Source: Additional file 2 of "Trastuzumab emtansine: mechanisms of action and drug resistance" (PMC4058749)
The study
The authors review trastuzumab emtansine (T-DM1), the HER2-binding antibody trastuzumab linked to DM1, a cytotoxic anti-microtubule drug that is released inside cells after the antibody is degraded in lysosomes. They discuss how it acts and what may limit its effect.

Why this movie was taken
It is one of three time-lapse movies, each of a different HER2-positive cancer cell line grown with either the plain antibody or the conjugate. This one shows JIMT-1 human breast cancer cells. Left panel: 1 μg/mL trastuzumab. Right panel: 1 μg/mL T-DM1 (labelled trastuzumab-DM1). The panels are separate fields. Images are greyscale transmitted light (apparently phase contrast; not stated), with no fluorescent marker mentioned, taken on a Cell-IQ system. The printed clock runs from 45 to 4181 min (about 69 h); the interval is not stated, but about 95 distinct images would mean roughly 44 min. Many frames are repeats. No scale is given. There is no untreated panel.

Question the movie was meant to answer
How do JIMT-1 cells behave over time with trastuzumab compared with T-DM1?

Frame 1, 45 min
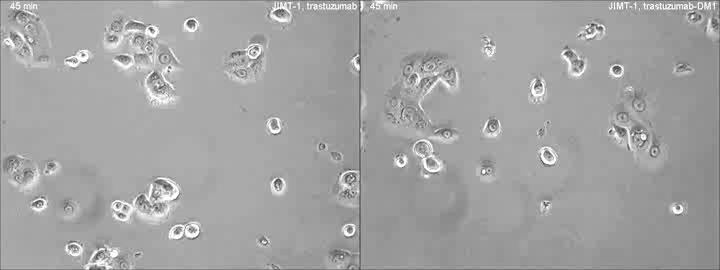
These JIMT-1 cells are HER2-amplified breast carcinoma cells that keep an epithelial habit. In both panels some have spread into flat islands, with nuclei and nucleoli visible through thin cytoplasm and broad lamellae at the free edges, while others sit singly or in pairs, rounded and phase-bright. The rounded cells could be in mitosis, still attaching after plating, or dying, and one frame cannot separate these; a few small, ragged, granular bodies are probably dead cells or debris already present.

Trastuzumab binds HER2 on the surface and can dampen its growth signalling, but JIMT-1 is known from other work to resist it, partly through HER2 masking and activated PI3K signalling. T-DM1 uses the same receptor as an entry route: the complex must be internalised and the antibody digested in lysosomes before DM1-containing catabolites reach tubulin. Dividing cells should then fail to build a working spindle, round up and stall, so the test is whether enough drug gets in despite that resistance.

At 45 min the two populations look alike, sparse and with ample room to grow, and the T-DM1 field shows no distinctive damage. That fits a drug needing hours of processing and, for its main effect, entry into mitosis. The T-DM1 field seems to start with somewhat fewer cells, so each panel is best judged against its own beginning.

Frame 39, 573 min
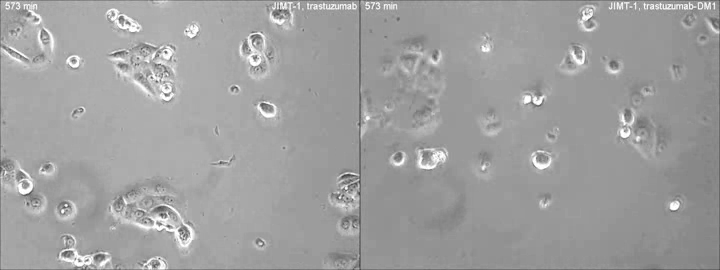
JIMT-1 cells in both fields still divide during these first hours, so neither treatment has yet closed off mitosis. With trastuzumab, a lower-island cell is round at 397 min, cleaved at 441 and flattened into the sheet by 485 min, and a cell beside the upper island, round from 89 min, is a doublet by 221 min. With T-DM1, a cell at the large island's edge rounds by 177 min and is two equal small spheres by 221 min, although afterwards only one attached body is seen there. A peanut-shaped T-DM1 cell gathers into one oval by 177 min and is two apposed halves by 309 min, a possible division.

Problems with T-DM1 appear cell by cell. One compact cell, bright from the start, becomes lobed by 397 min and is now two small bright bodies, from late cleavage or fragmentation. A rounded pair becomes a persistently blebbing mass. Beside a large flat cell, a spindle-shaped cell rounds by 529 min and its flat neighbour by 573 min. The large island looks blurred and granular, but focus has drifted there, so I would not call it damage.

With trastuzumab, islands keep crawling and one rounded, blebbing cell has respread. Bright, ragged bodies appear here too, so some death is not specific to T-DM1. Neither field has clearly expanded.

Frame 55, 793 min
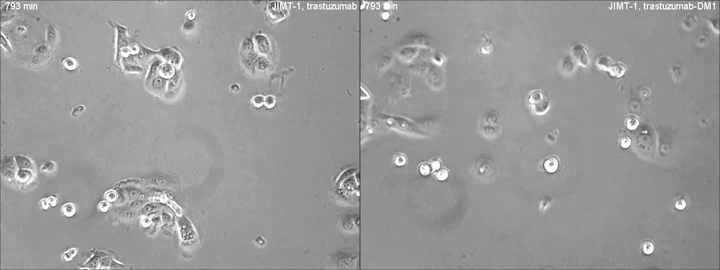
The two populations are separating by how rounding ends. With trastuzumab, a lone spindle-shaped cell is still attached and elongated at 749 min and is a pair of equal, touching round cells at 793 min, most simply a mitosis completed within one imaging interval; an upper-island cell round at 705 min is likewise a doublet by 793 min. Two flat cells beside the lower island rounded together by 749 min, and one now looks like two bodies, probably cleaved though blebbing is possible. The islands keep rearranging, so trastuzumab leaves motility and apparently division intact here.

With T-DM1, rounded cells persist. The two cells that rounded beside the large flat one by 529 and 573 min are still smooth spheres, now for about four hours, and several others have become compact spheres, consistent with DM1 holding cells in mitosis, though dying cells can look similar.

The two compact bodies appear to have become a single larger, two-lobed cell by 793 min, so late or failed cytokinesis is likelier than fragmentation. The island's nuclei are visible again, supporting focus drift rather than damage.

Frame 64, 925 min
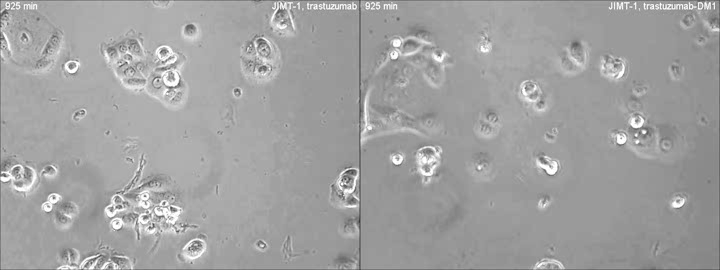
Trastuzumab-treated cells complete mitosis and re-adhere, which T-DM1 cells do not visibly manage here. One lone round trastuzumab cell is a cleaved doublet by 837 min, and its daughters have flattened side by side by 881 min, so spindle, cleavage furrow and adhesion all work. A rounded cell at the edge of the large island also appears to split, and several cells there are now round. The equal pair that cleaved by 793 min loosens and has left view by 881 min, probably detached, so that example did not end in re-adhesion.

With T-DM1, rounded cells change into lobed, granular forms rather than matched daughters. A lone sphere becomes lopsided, and two clusters become broader, irregular masses. Mitotic slippage, failed cytokinesis and early death all fit. The two spheres beside the large flat cell remain round, both now for about six hours, consistent with arrest; however, a trastuzumab island cell also stays round throughout this interval, so persistent rounding alone is not diagnostic.

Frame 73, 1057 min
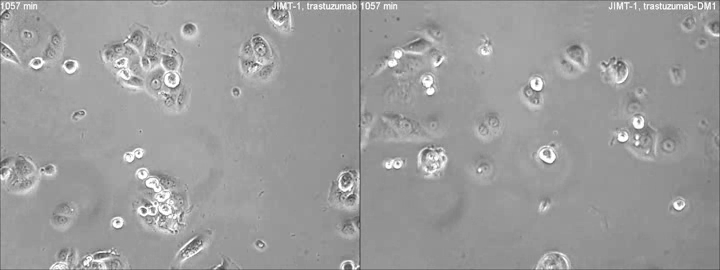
The trastuzumab-treated cells carry rounding through to re-adhesion: the cell splitting at the edge of the upper island has flattened back into the sheet by 1013 min, and a large round cell in the lower island is probably the adjacent pair seen at 1057 min. Their spindles and cleavage furrows therefore appear functional. The neighbouring island cell nevertheless stays round, and bright cells on the lower island shift their positions bodily, suggesting weak attachment; some may be dying.

With T-DM1, outcomes are mixed but poorer. The lone two-lobed cell has drawn back into one sphere, so its lobes did not become two daughters, fitting blebbing or failed cytokinesis. Both spheres beside the large flat cell have now stayed round for at least eight hours, consistent with mitotic arrest. A small sphere has become two equal bodies by 1013 min, possibly by division, fragmentation or a drifting neighbour; neither has spread. A cell at the large island's edge contracts by 1013 min into two unequal bright bodies by 1057 min. Two larger masses remain blebbed and granular, probably dying.

One cluster I called an irregular mass now shows a flattened cell beneath a round one, so not all of it was failing.

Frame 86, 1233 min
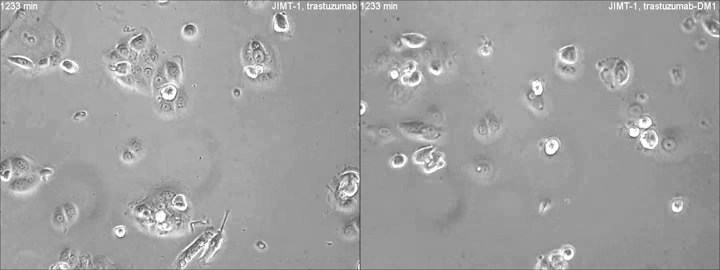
Trastuzumab-treated cells complete the last step of division, restoring adhesion. The round pair above the lower island becomes two flattened, apposed cells with visible nuclei by 1101 min and stays spread, while the adjacent pair within that island flattens into the sheet, supporting the earlier reading of division. Fewer bright cells remain there; one loose sphere probably drifts away and leaves view. The upper island's round cell persists, so this field still contains failures.

With T-DM1, spread cells are still being lost. The large flat cell beside two spheres holds its shape through 1189 min, then draws in to a bright, granular round body by 1233 min. This could be late mitotic entry or contraction during death. Its two neighbours have stayed round for at least 11 hours, consistent with DM1 arrest. A large cell at the lower edge abruptly becomes a cluster of bright lobes, probably dying.

The two small equal bodies I considered a possible division now appear as one larger round cell, making failed cytokinesis or blebbing likelier, although one body may have drifted away.

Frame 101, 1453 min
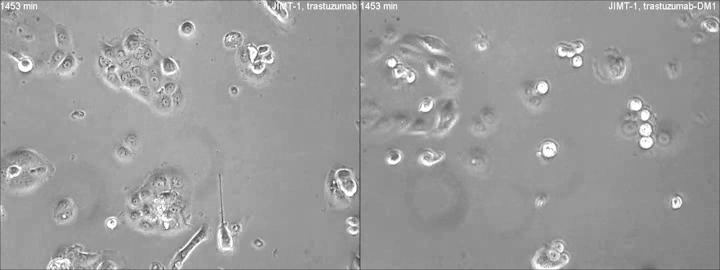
T-DM1-treated cells can still cleave, but the products stay rounded. The large cell that rounded at 1233 min remains a sphere through 1321 min, becomes violently irregular by 1365 min, and is two similar spheres by 1409 min, about three hours after rounding. That favours late mitotic entry over the death contraction I considered, although fragmentation remains possible; neither product has spread by 1453 min. The flat cell beneath a round neighbour also loses attachment, and the pair becomes a cluster of bright lobes. This fits partial microtubule damage, probably with uneven drug delivery between cells. Other cells resist or recover: a blebbed cell flattens into a ruffled disc, and the lower-edge lobed mass partly respreads, weakening my reading of death.

With trastuzumab, the upper island packs in more flat, nucleated cells, consistent with proliferation. Its long-rounded cell, a sphere for about ten hours since 705 min, becomes a ragged granular body at 1365 min and is gone by 1409 min, most simply a death, so long rounding is not exclusive to T-DM1. The lower island's bright sphere becomes granular fragments by 1453 min, probably a death.

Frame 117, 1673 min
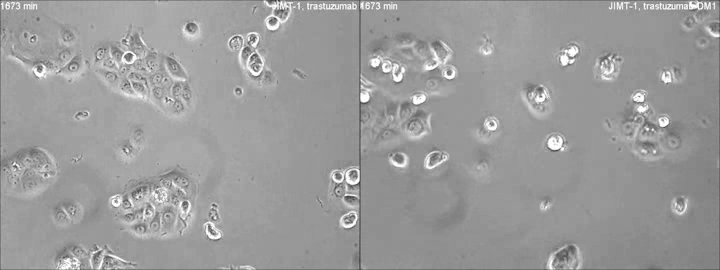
The T-DM1 cells now diverge sharply, even as neighbours. The two lower spheres of the column beside the large flat cell's former site are probably that cell's products; they flatten by 1497 min into adjoining, nucleated cells and stay spread, so at least one division here appears to end in re-adhesion, though the nuclei may still be abnormal. Small bright vacuoles appear in both daughters by 1673 min. The two spheres above stay round through 1585 min, about 17 hours in all, then shrink and turn ragged by 1629 min, most simply death after long arrest. The ruffled disc I thought was recovering becomes granular and broken, possibly dying, and a group of small spheres crowds into a bright clump by 1673 min. Uneven intracellular DM1 could explain this, but is not measured.

With trastuzumab, the upper island stays nucleated and cohesive, and one cell within it has rounded, possibly for mitosis. The left island's central round cell is replaced by flat sheet. Two elongated cells nevertheless contract; one becomes a ragged body, so losses continue there too.

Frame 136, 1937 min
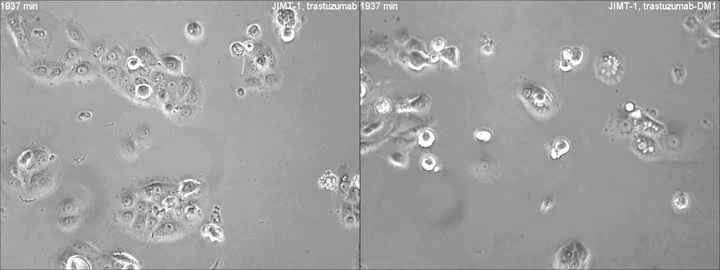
T-DM1-treated cells are now losing the flat, cohesive sheet that had survived near the upper island. Bright granular bodies accumulate within it from 1805 min, and by 1937 min it has pulled into separate, narrow cells. A large nucleated cell at its edge stays flat through 1893 min, then is probably the sphere seen at 1937 min; below it, an elongated cell swells and rounds by 1893 min. Both fit late mitotic entry, where DM1 could act, or contraction during death. A flat cell lying beneath a small sphere rounds by 1849 min, leaving two loosely touching spheres, so attachment is failing there. The larger lone sphere, uncleaved since about 1189 min, becomes lobed by 1937 min after nearly 12 hours of rounding.

The spread pair of probable daughters persists, but its bright vacuoles enlarge, perhaps swollen endolysosomes or general stress. The broken disc stays attached and densely granular.

With trastuzumab, the two upper islands join through flat, nucleated cells, and a stacked bright group partly respreads. An edge cell rounds by 1937 min, possibly for mitosis, while a ragged granular body near another group is probably dying.

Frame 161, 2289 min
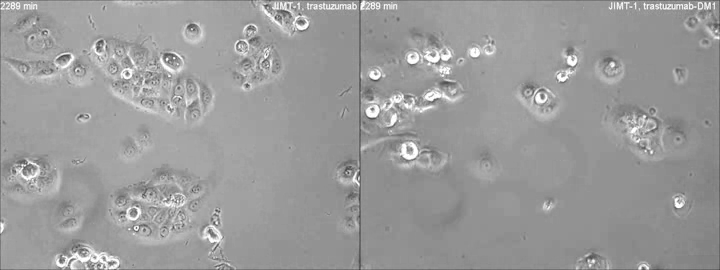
Trastuzumab-treated cells keep cycling, while T-DM1-treated cells take far longer to leave the rounded state and leave it badly. With trastuzumab, the edge cell I suspected of entering mitosis at 1937 min is a doublet on the lower island by 2025 min and has merged into the sheet by 2113 min. A cell between the upper islands rounds by 2157 min and is cleaved by 2201 min, and the upper island now looks more densely nucleated. Losses continue: the lowest group has become a cluster of bright spheres, rounded or poorly attached.

With T-DM1, the sphere at the sheet's edge stays round for nearly six hours, consistent with DM1 arrest. Its lower neighbour blebs, becomes lobed and respreads by 2289 min; slippage without proper cleavage is likely, though division is possible. The vacuolated daughters stay attached while their vacuoles swell and merge; a round cell resting against them breaks up by 2113 min and spreads granular debris over them. The broken disc smooths by 2201 min into a flat cell with a visible nucleus, so it had survived. One elongated cell still leaves its cluster and crawls, showing that damage is uneven.

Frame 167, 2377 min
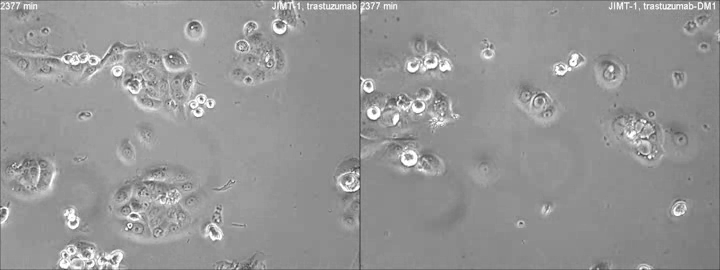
Trastuzumab-treated cells divide in quick succession, showing that the antibody is not keeping JIMT-1 out of the cell cycle. Flat cells at the upper island's lower edge are replaced by two spheres by 2333 min and a cluster of four smaller ones by 2377 min, most simply two neighbouring mitoses cleaving within one imaging interval. A row of four bodies between the upper islands probably includes another division. The two daughters born near 837 min beside the lower island had stayed spread side by side; one is round and the other contracting at 2333 min, and they are a cluster of small bodies at 2377 min, so they re-enter mitosis about 25 hours after their birth. In the lower island, a round cell becomes a doublet, then flattens into the sheet, and the lower-left island's bright cell respreads.

With T-DM1, the round cell beside the sheet's lower neighbour shows no cleavage, extending its probable arrest to about 7.3 hours. The cell leading the upper strand becomes granular by 2377 min, probably stress, though debris has stuck to its edge. In the central group, the compact body with concentric outlines flattens and shows a nucleus by 2377 min without a daughter pair; it could be slippage, or an interphase cell lying over or within its neighbour.

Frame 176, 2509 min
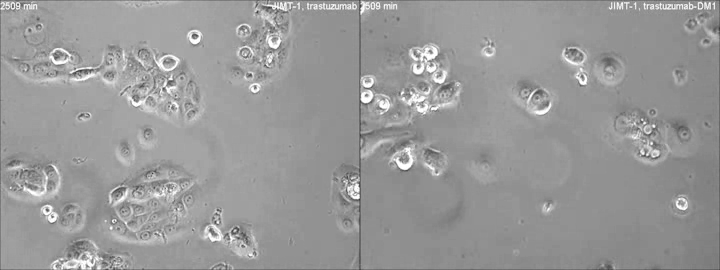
Trastuzumab-treated cells finish the divisions begun earlier: the four small bodies at the upper island's lower edge mostly flatten by 2421 min, and elongated, nucleated cells occupy that edge by 2509 min. That supports two completed mitoses with rapid re-adhesion. The cluster formed by the dividing sister pair settles into a flat, nucleated patch by 2509 min. Two small spheres lie beside it, probably remaining daughters not yet spread, though drifting cells are possible.

With T-DM1, the upper cluster becomes a group of at least five separate spheres by 2465 min, none spread by 2509 min, with few flat cells left around them. Mitotic entry, abnormal cleavage and loss of adhesion could all contribute. The long-rounded cell stays uncleaved for about 9.5 hours, consistent with arrest, while its neighbour contracts into a ragged body. The upper strand's leading cell, however, re-extends a smooth lamella, so its granularity at 2377 min did not mean lasting decline and was probably partly attached debris.

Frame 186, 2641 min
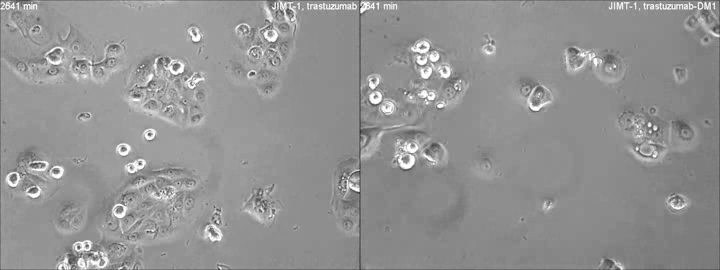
Trastuzumab-treated cells are still entering mitosis readily. Two isolated flat cells between the islands, each with a clear nucleus, round at 2597 and 2641 min; they are the daughters that flattened together by 1101 min and stayed side by side, so these sisters re-enter mitosis within one interval of each other, about 26 hours after their birth. A cell at the lower island's edge stays round from 2553 to 2641 min without cleaving. In the left island a bright cell seems to become two small spheres by 2597 min, then four cells stand rounded over thin sheet at 2641 min, from clustered mitoses, loosened adhesion or both. The paired small spheres beside that island probably drift away, so they are poorly attached.

With T-DM1, the upper spheres remain unspread for about three hours, supporting arrest or failed re-adhesion. The long-rounded cell becomes one large and one small body after almost 12 hours, suggesting abnormal cleavage or fragmentation rather than clean division. Its neighbour has respread, so the contraction noted at 2509 min was reversible. In the vacuolated pair, one vacuole again comes to dominate the lower cell, which stays attached, probably stress.

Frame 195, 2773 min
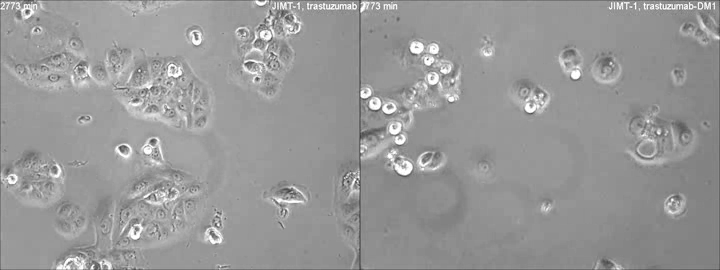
Trastuzumab-treated cells complete the near-synchronous sister mitoses seen rounding at 2641 min. One isolated sphere is a cleaved doublet by 2685 min; the other probably cleaves beside the existing small pair, making four bodies, and part of that cluster is spreading by 2773 min. At least three of the left island's four rounded cells are smaller pairs by 2685 min and have mostly rejoined a flat, nucleated island by 2773 min, so these were clustered mitoses rather than lasting loss of adhesion. The lower island's edge cell appears lobed or paired by 2729 min, about three hours after rounding, and starts to flatten. One round upper-island cell instead turns ragged by 2729 min, probably dying. The ragged cell to the lower island's right briefly fans out a lamella, so it is still motile.

With T-DM1, most spheres in the upper cluster stay unspread for about five hours, consistent with arrest or failed re-adhesion, with flat nucleated cells at its edge. The long-rounded cell's small fragment probably separates while the large body stays round. Its flat neighbour shows two compartments within one outline, fitting binucleation after failed cytokinesis or two apposed cells. The large vacuole persists in a cell that remains attached.

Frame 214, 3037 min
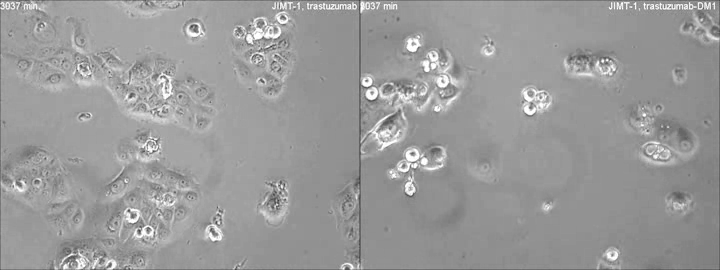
T-DM1-treated cells now show how prolonged rounding can end. The sphere followed since 1937 min stays round for about 14 hours, then breaks into a blebbing, granular mass within one imaging interval, by 2817 min, and collapses to remnants. That fits death during arrest or after slippage. Its neighbour's two compartments merge into one outline and it respreads, so binucleation gains no support.

Vacuolation looks dynamic. A flat cell at the field's edge inflates a large vacuole from 2817 to 2993 min, and by 3037 min it has shrunk to granular cytoplasm. The older vacuole is replaced by a compact oval body containing rounded compartments. Swollen endolysosomes are possible, as T-DM1 is processed there, but so are general stress or, in the second case, an engulfed cell. The upper spheres part ways: the one at the right edge stays smooth and uncleaved, about six hours since 2685 min, while another blebs from 2905 min and a third is lobed by 3037 min, as flat cells still stretch between them.

With trastuzumab, the daughters between the islands mostly flatten and approach the lower island, and new round cells appear within it, so cycling probably continues. The ragged motile cell turns granular, probably stressed.

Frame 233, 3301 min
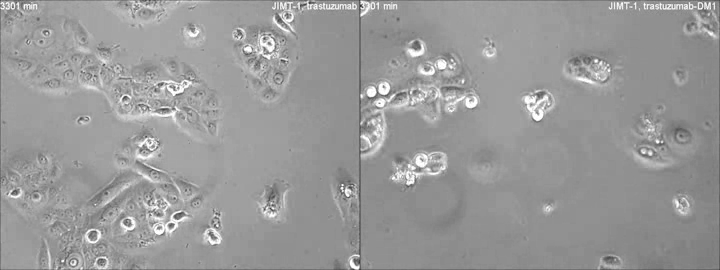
T-DM1-treated cells keep inflating and emptying large vacuoles, so this is repeated stress rather than a single terminal event. The edge cell I described as shrunk to granular cytoplasm has a rounded compartment again by 3081 min, which enlarges and persists while the cell stays attached. The oval body's compartments give way to one large space by 3125 min, then it has a flatter outline with two small bright inclusions by 3301 min; that favours a vacuolated living cell over an engulfed one. Swollen endolysosomes remain unproven.

Rounded cells now differ in outcome. The sphere at the right edge of the upper cluster is still uncleaved, more than ten hours since 2685 min, consistent with arrest. The lobed and blebbing spheres near it instead settle by 3301 min as single attached bodies with no evident daughters, fitting slippage or recovery from blebbing. In the lower group, a small sphere becomes ragged by 3301 min, probably dying, as its flat neighbour keeps ruffling.

With trastuzumab, the lower-left and lower islands merge through flat nucleated cells, with several round cells still present. The ragged motile cell rounds by 3169 min, then respreads undivided, so its stress is not yet lethal.

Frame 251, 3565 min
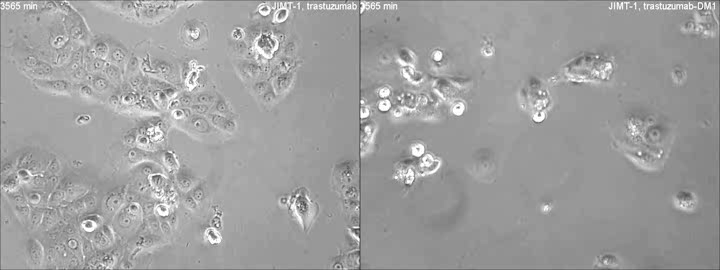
T-DM1-treated JIMT-1 cells that stay attached can still remodel, while the rounded ones remain stuck. The sphere at the upper cluster's right edge shows no cleavage for nearly 15 hours in all, and two small spheres on its left also stay round throughout, fitting arrest or failed re-adhesion. The re-attached cell above those two becomes two-lobed by 3477 min, but by 3565 min it is one bright body with a flatter piece beside it rather than two spread daughters, suggesting unequal cleavage or blebbing. The field-edge cell loses its large vacuole again, within about 90 min, and becomes narrow and granular. Conversely, the central blebbing group flattens into a granular cell, and an oval neighbour reaches toward it by 3521 min, so protrusion and adhesion are not abolished. A second sphere appears in the lower group, probably a flat cell contracting.

With trastuzumab, flat nucleated cells now link the upper and lower islands. A cell between them rounds by 3389 min and is probably a doublet by 3433 min. The isolated motile cell keeps ruffling and crawling, while bright, ragged bodies carried over the sheet suggest ongoing losses.

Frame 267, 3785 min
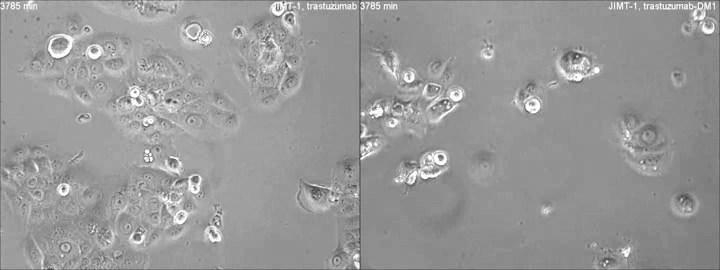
T-DM1-treated cells that have rounded now meet different ends. The two small spheres left of the upper cluster turn lobed and fuse visually into a ragged mass by 3697 min, most simply death after prolonged rounding. The right-edge sphere stays uncleaved beyond 18 hours, consistent with arrest. The cell that was two-lobed at 3477 min resolves by 3609 min into one small sphere beside a flattened piece, and the sphere then stays round, so matched daughters never appear. A separate small sphere at the cluster's upper right, round for at least 11 hours, settles onto a thin, nucleated cell from 3653 min and has flattened by 3785 min; slippage is possible. Elsewhere attached cells contract: the ruffling cell of the lower group rounds by 3653 min and partly respreads by 3785 min, and a cell of the central group is round by 3785 min, while the vacuolated field-edge cell stays attached and angular.

With trastuzumab, a very large flat cell at the upper island's corner retracts at 3741 min and is a sphere by 3785 min, probably entering mitosis, perhaps polyploid given its size. A smaller neighbour is already round at 3741 min. The isolated motile cell crosses to the right-hand island and reaches its edge, showing intact polarity and migration.

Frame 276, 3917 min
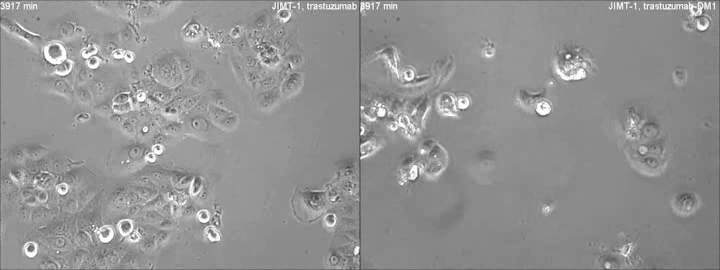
Trastuzumab-treated JIMT-1 cells are still dividing after about 65 h. The smaller cell beside the giant sphere, round since 3741 min, stays round through 3873 min and is a cluster of three small bodies by 3917 min, most simply cleavage about three hours after rounding, perhaps multipolar. A nearby cell rounds from 3829 min and is a doublet by 3917 min, so rounding to cleavage takes roughly 90 min there. A bright cell between the islands also becomes a pair by 3873 min. The giant cell remains uncleaved, perhaps because a polyploid spindle is slow to align. Two large cells in the lower island contract and are round by 3917 min, while a round cell near the top turns granular and ragged, probably dying.

With T-DM1, the lower group's round cell flattens by 3873 min into a broad lamella without clear daughters, fitting slippage or reversible contraction. The upper cluster's right-edge sphere stays uncleaved beyond 20 hours, its attached neighbour draws into a compact, rounded body, and other cells there contract into a ragged, granular strip, probably dying.

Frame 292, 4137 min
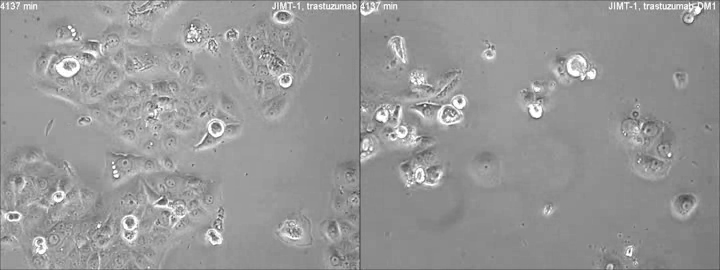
Near the end of the recording, trastuzumab-treated cells still turn rounding into new sheet. The small bodies beside the giant sphere flatten by 4049 min, as does the pair between the islands by 4005 min, supporting completed divisions. An elongated cell at the upper island's corner rounds by 4049 min, probably entering mitosis. The giant cell stays uncleaved for nearly six hours, so delayed mitosis is not unique to T-DM1. The motile cell separates again from the right-hand island and turns granular, so its contact was not stable.

With T-DM1, the small sphere above the upper cluster that came from the two-lobed cell stays smooth through 4093 min, almost nine hours after it formed at 3565–3609 min, then becomes a granular cluster by 4137 min, probably death. A broad granular cell contracts into a blebbed sphere, while the attached cell under the right-edge sphere stays one compact, vacuolated body. The right-edge sphere remains uncleaved for about 24 hours, probably arrested or dead. A flat cell re-extends within the ragged strip I called dying, so part of it survives. DM1 activity remains the likely explanation, with incomplete killing.

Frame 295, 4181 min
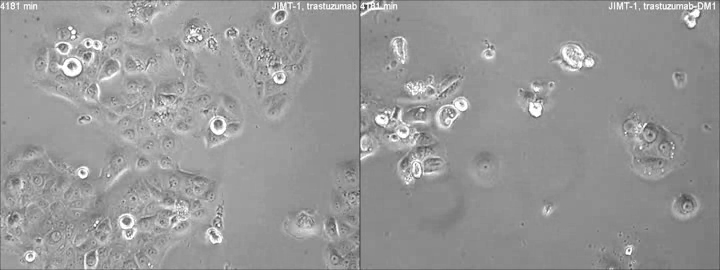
The recording ends with trastuzumab-treated JIMT-1 cells still dividing into linked, nucleated islands that cover about twice their starting area, while T-DM1 leaves a sparse, damaged but living remnant covering about the same area as at the start. With trastuzumab, a bright doublet in the lower-left island gives way to flat sheet, fitting re-adhesion after division, and a small pair of round cells appears above the giant sphere, probably a new cleavage. The giant cell and the island-corner cell stay round, the latter drawing in its tail, and the isolated granular cell respreads.

With T-DM1, the upper cluster's right-edge sphere remains uncleaved for about 25 hours, and the attached cell beneath it is one notched, vacuolated body. The blebbed sphere becomes an irregular granular mass, probably dying, yet a lower-group cell flattens. The patch that held the vacuolated daughters is still spread, with clear nuclei, so vacuolation there was survivable.

Together this supports trastuzumab resistance with T-DM1 sensitivity that is real but incomplete, perhaps through uneven DM1 delivery; without an untreated panel, trastuzumab could still be slowing growth.

